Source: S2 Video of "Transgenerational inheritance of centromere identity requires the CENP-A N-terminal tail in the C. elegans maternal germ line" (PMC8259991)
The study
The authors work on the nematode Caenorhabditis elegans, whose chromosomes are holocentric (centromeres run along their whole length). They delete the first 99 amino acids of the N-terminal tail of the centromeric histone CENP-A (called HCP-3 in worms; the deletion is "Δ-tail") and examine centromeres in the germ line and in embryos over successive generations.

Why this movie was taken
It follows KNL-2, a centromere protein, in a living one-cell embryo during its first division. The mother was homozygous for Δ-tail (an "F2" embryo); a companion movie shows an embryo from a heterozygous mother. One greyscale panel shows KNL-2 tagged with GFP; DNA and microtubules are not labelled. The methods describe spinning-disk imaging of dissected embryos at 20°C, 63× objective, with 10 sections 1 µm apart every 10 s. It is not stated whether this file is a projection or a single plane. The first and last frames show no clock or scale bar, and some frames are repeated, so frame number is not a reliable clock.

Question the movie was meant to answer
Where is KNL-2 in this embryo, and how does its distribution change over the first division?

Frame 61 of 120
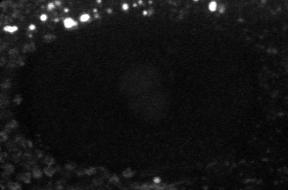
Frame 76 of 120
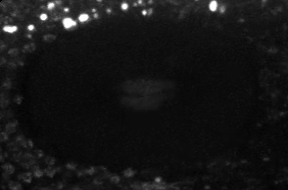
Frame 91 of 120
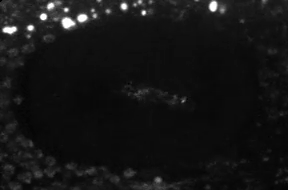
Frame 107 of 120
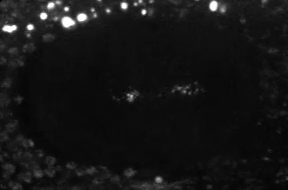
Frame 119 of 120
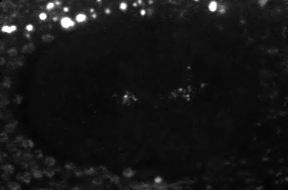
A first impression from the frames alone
Discrete KNL-2 spots appear only as the nuclear haze clears, and appear first at the edge and pole-ward tips of the lobes. Frames: both lobes are diffuse through about frame 81. At 85 a line of weak spots lies along one edge of the longer lobe and its posterior tip. At 88 spots mark both ends while the middle is still hazy, and by 91-98 the whole structure is spots. Knowledge: normal KNL-2 already coats condensing chromosomes in prophase, and HCP-4 and ROD-1 in similar embryos leave no spots. Inference: if haze only masked pre-existing patches, they should emerge wherever the haze thins. An ends-first order could instead mean that chromatin nearest the poles is exposed or condensed first, that leftover CENP-A patches are captured by microtubules and dragged poleward, or that KNL-2 clusters anew on exposure to mitotic cytoplasm. KNL-2 might then bind chromatin without a tail-dependent CENP-A platform but fail to build a kinetochore. Thinner haze at the tips is the simplest rival.

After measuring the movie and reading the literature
Centromere protein clumps on spindle as haze clears
In one worm embryo whose mother made only tail-less centromeric histone, the centromere protein KNL-2 stays hazy until late in the first division and then gathers into bright dots along the probable spindle; these are most likely the microtubule-associated dots the authors already reported, and the claim that the ends light up first holds for brightness but not clearly for timing.

What cannot be tested comes first. The movie shows one embryo with KNL-2 alone: no DNA, no microtubules, no bleaching, no raw stacks. Whether the dots sit on the spindle, off chromatin, or arise from the haze is therefore not shown by it.

What is seen. In 1 of 1 live F2 KNL-2 embryo, haze turns into dots late. Background-subtracted peaks stay at 4-7 grey levels through frame 80, then reach 14 at 85, 30 at 86 and 83 at 93; the dots' share of signal goes from zero to about 0.4. F1 KNL-2 shows structure from prophase, so the measure works. F2 HCP-4 and ROD-1 haze lengthens along the spindle without such dots.

The ends-first order is not confirmed. The earliest faint candidates (frames 81-83) lie at 0.55-0.76 of band length, and dots soon occupy nearly the whole band. The poleward portions become brighter and the middle stays dim. The encoder changed its smoothing just before onset, so the order of faint spots is unreliable.

Haze thinning may contribute. Simulated spots of peak 20 or less are invisible in a maximum projection (0 of 240), whereas spots of peak 45 are always found (120 of 120). The smoothed peak reaches 125, so dots gained brightness while band total varied by about 23%. That fits gathering, but F1 signal also concentrates as its plate compacts, so concentration alone does not point to the spindle.

Are the dots on chromosomes? Across different embryos, F2 chromatin spans about 0.10 of embryo length just before rocking and KNL-2 dots about 0.22-0.30; late values are about 0.21-0.28 and 0.35-0.4. Chromatin stretches fast at this stage, so misalignment would shrink the early gap. The direct evidence is the paper's fixed F2 image: compact DNA in the centre, dots running off it toward both poles. This meets the reader's own refuting condition for a purely chromatin account.

The authors already say so. Their text has KNL-2 clustering in large dots with microtubules and cites an earlier study; Fig 5B is diffuse through metaphase and dotted at anaphase; Fig 7A draws KNL-2 on microtubules.

I therefore rate this as a known phenotype seen in motion. Clustering partly on the spindle is the likeliest account (about 0.6); unmasking and chromatin-bound remnants remain open. Only the finer timing is left, in one embryo. Labelled tubulin and histone with bleaching of the haze would settle it.

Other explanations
1. Weak pre-existing patches uncovered as haze thins (0.2 as main cause; some contribution likely). For: median haze is 12-15 in the middle and 4-5 at the ends; in a simulated maximum projection 0 of 120 spots of peak 10 and 0 of 120 of peak 20 were found, and 57 of 120 of peak 30. Against: spots of peak 45 were found in 120 of 120 trials in both models, so later bright spots were not there at that brightness. Whether weaker precursors existed is untested.
2. Leftover CENP-A Δ-tail patches on chromatin, compacted or pulled poleward (0.15, raised after the check). For: the text says CENP-A Δ-tail stays on chromatin; chromatin itself stretches along the spindle; F1 signal also concentrates. Against: S4A dots lie off DNA; HCP-4 and ROD-1 form no dots in F2.
3. Compression or focus artefact (0.05). Encoder smoothing changes before onset, but dots persist, rock with the spindle and occur in the fixed embryo.
A true ends-first wave is a claim about order, not a separate cause: below 0.1, because the earliest candidates are not terminal.

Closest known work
Nearest paper opened: PMC8259991, the source (passages and figures). Same: diffuse then dotted F2 KNL-2 (Fig 5B), dots on microtubules (text, S4A, Fig 7A). Left as new: only the finer time course, rapid brightening around onset of rocking with strongest poleward spots, in one embryo.
Maddox et al. 2007 (PMID 17339379): not opened; the one id I tried was not in the open collection. Known only through the authors' statement that it saw KNL-2 relocate to the spindle on loss of CENP-A.
PMC8714079 (passages opened): KNL-2 phosphosite mutants; KNL-2 stays chromosome-bound, no spindle dots in those passages. PMC8450102 (passages opened): KNL-2 on artificial chromosomes; no spindle dots in those passages. The Desai-lab preprint on the tail interaction, named in the response letter, was not found by search and not read.

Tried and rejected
Whole-box integrated signal: dominated by a one-level background offset; replaced by local-background mask. Frame number as clock: rejected because of repeats; stages aligned by rocking, which is itself uncertain by several frames. Noise skew as a test of projection: 0.61, inconclusive after compression. Automatic embryo-length measurement from edge profiles: edges unclear, so lengths are given as ranges. HCP-4 peak of 58: one fixed spot in three video frames, set aside. Early speckles in one pronucleus (frames 1-16) fade by about frame 24 and could not be linked to the late dots.

